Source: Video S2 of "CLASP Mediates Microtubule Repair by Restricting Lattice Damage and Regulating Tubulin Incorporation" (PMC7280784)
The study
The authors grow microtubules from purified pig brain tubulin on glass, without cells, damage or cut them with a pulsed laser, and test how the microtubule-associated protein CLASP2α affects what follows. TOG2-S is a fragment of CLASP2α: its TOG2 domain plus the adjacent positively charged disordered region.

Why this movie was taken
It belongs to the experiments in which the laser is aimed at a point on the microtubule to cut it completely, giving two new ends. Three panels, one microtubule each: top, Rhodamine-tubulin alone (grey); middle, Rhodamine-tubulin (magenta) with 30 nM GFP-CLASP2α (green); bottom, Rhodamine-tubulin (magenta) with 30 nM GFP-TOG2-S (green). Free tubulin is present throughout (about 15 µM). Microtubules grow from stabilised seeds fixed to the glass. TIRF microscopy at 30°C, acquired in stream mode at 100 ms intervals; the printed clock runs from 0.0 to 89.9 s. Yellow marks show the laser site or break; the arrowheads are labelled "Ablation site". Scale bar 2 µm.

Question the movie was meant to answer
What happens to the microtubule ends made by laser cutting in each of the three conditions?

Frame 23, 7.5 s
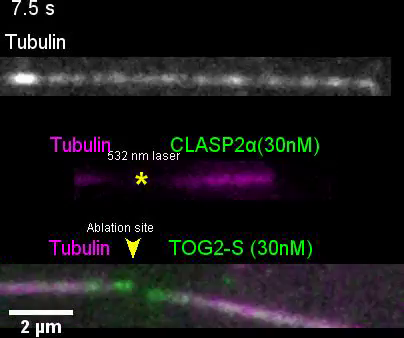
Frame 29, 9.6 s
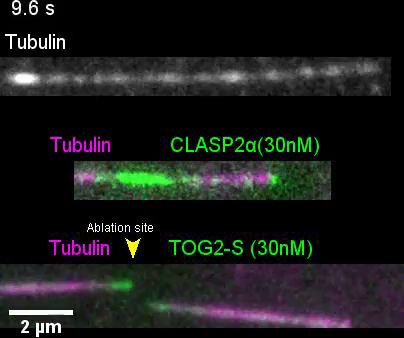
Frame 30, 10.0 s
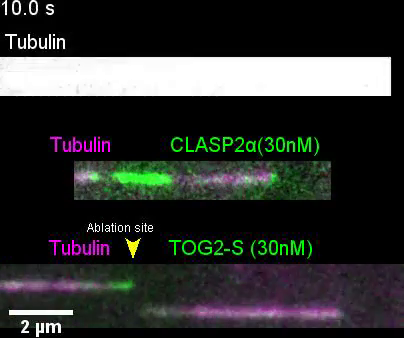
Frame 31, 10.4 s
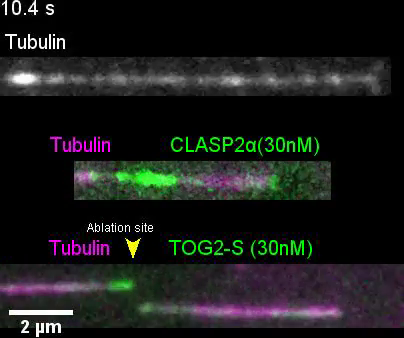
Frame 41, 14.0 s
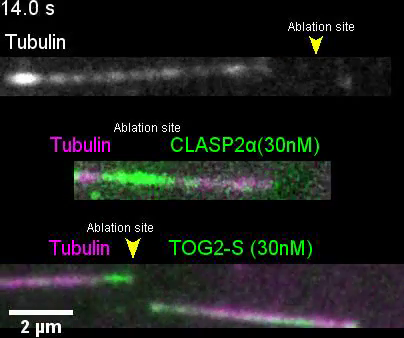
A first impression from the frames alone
Rhodamine returns to the held end roughly 30 s before steady elongation. Seen: after the cut the end barely moves for about 40 s, yet a thin rhodamine rim appears by about 18 s and strengthens. A clear extension beyond the TOG2-S stretch develops only after about 50 s. Inference: an end that neither shrinks nor elongates may first fill in a ragged set of protofilaments, and elongate only when enough are level. Blocking loss, repairing the end and growing would then be separate steps.

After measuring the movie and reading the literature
Cut microtubule end idles, then regrows
In the one laser-cut microtubule shown, an end held by a CLASP fragment stayed nearly still for about 40 seconds while a tiny cap of fresh tubulin collected at its tip, then grew steadily; these images cannot tell repair of a ragged end from slow, stop-and-go growth.

A laser cut exposes a microtubule end that, in tubulin alone, usually shrinks to the seed. In this movie's single TOG2-S microtubule the seed-side end is instead held. The first reader saw rhodamine return to it long before it clearly lengthened, and suggested that a ragged end is filled first and extended later.

The test needed for that idea could not be met here. A comparison of a short, fully bright new tip with a partly bright rim fits both about equally, but on synthetic profiles with this movie's noise it misses a true half-bright rim of the relevant size in two thirds of trials. Equal fits therefore prove nothing. Protofilament number and nucleotide state are untested.

The timing is largely right, for one end of one. The tip moved at about 2.8 nm/s until 52 s (95% 49-56 s), then about 27 nm/s, or 1.6 µm/min. New rhodamine is absent at 8.5 s and detectable by 11-14 s, leading steady growth by 35-40 s. Refocusing does not explain it: the adjoining stretch stays dim while older lattice fades. The 18 s reading falls where the tip is mostly out of the crop, and early magenta is weak compressed colour beside bright green.

The rim does not strengthen steadily. Around 27-30 s the tip advanced, then lost about 0.13 µm by 33-36 s while the green patch stayed put. Fresh tubulin remains beyond a nearly fixed boundary, and the TOG2-S-covered stretch never regains rhodamine, as expected of persistent bleached or damaged lattice.

Measurements also lean towards filling: the partial rim had lower residuals in 5 of 9 pause windows, and rim intensity at 11-30 s looks about half bright. But that deficit shifts with the assumed boundary and blur, and intensity looks near full by about 33 s, some 20 s before fast growth, so completion does not plainly gate growth. I favour a paused, hesitant end that later switches to growth (about 60%); the trigger is not shown.

The delay may not be special to TOG2-S. The one CLASP2α end shows only a weak change of rate, and in the one tubulin-alone microtubule outgrowth from the seed is visible about 25 s after the end arrives. The source text reports regrowth at 29% of TOG2-S cuts without a lag in passages read; its Fig S2A prints this microtubule's kymograph, where the delay is visible. The group's 2018 paper reports TOG2-S pauses up to about 60 s and recovery of incomplete tips. This is a new case, at one laser-cut end, of known behaviour. No other movie opened repeats it.

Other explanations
1. Ragged end fills first, elongates later (first reader), about 20%. For: dim rim at 11-30 s and thin extension at 27-30 s (hi 39±2, end at 137); known CLASP-supported incomplete tips. Against: rhodamine fell at 31-40 s; rim intensity already looks near full by about 33 s, about 20 s before growth switches, so completion does not obviously gate growth; the early deficit is model-dependent.

2. Optical/codec effects as main cause of the early rim, about 12%. For: early green in the rim falls 85 to 50 as magenta rises; half-resolution colour and fringes. Against: positive M-G covariance, flat stretch, and same boundary later becomes real growth.

3. Steady slow elongation from the cut, <5%: one line fits far worse and the end steps back.

4. Laser damage delaying regrowth irrespective of TOG2-S: not excluded and overlaps with the best explanation; no held end exists without CLASP/TOG2-S here.

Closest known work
PMC6035287 (Aher 2018, opened). Same: TOG2-S-induced pauses or very slow growth up to about 60 s; CLASP2α/TOG2-S hold incomplete tips and promote recovery, with tip-profile fits. Differs: growing, not laser-cut, ends; pauses at 200-400 nM, most obvious with EB3ΔTail; repair scored by EB3 comets. Left as new: the timing of rim and growth at one laser-cut end at 30 nM.

PMC7280784 (source, opened): regrowth fraction and this kymograph, no timing.

PMC8798045 (SSNA1, keyword passages only): damage-sensing stabiliser that slows dynamics, per abstract; no laser-cut result found.

Searches found nothing closer; 'stutter' and 'intermediate state' CLASP papers are recalled from memory and unverified.

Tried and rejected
Registration by rhodamine profile (unreliable); green patch centroid used instead, 113-115 px throughout. All-free double-edge fit: degenerate before about 25 s. Sigmoid taper width: not interpretable at blur about 3 px and shows no sharpening. Full- vs partial-rim comparison: underpowered, so my earlier use of equal fits as support is withdrawn. Green-to-magenta tip offset: not diagnostic, since green was already +3.3 px beyond magenta at the uncut tip. Rhodamine mass curve exceeds combined-edge displacement by about 2-4 px in most of the pause, as filling would give, but depends on intensity and baseline choices. Minus-end magenta cap seen by eye, not quantified.

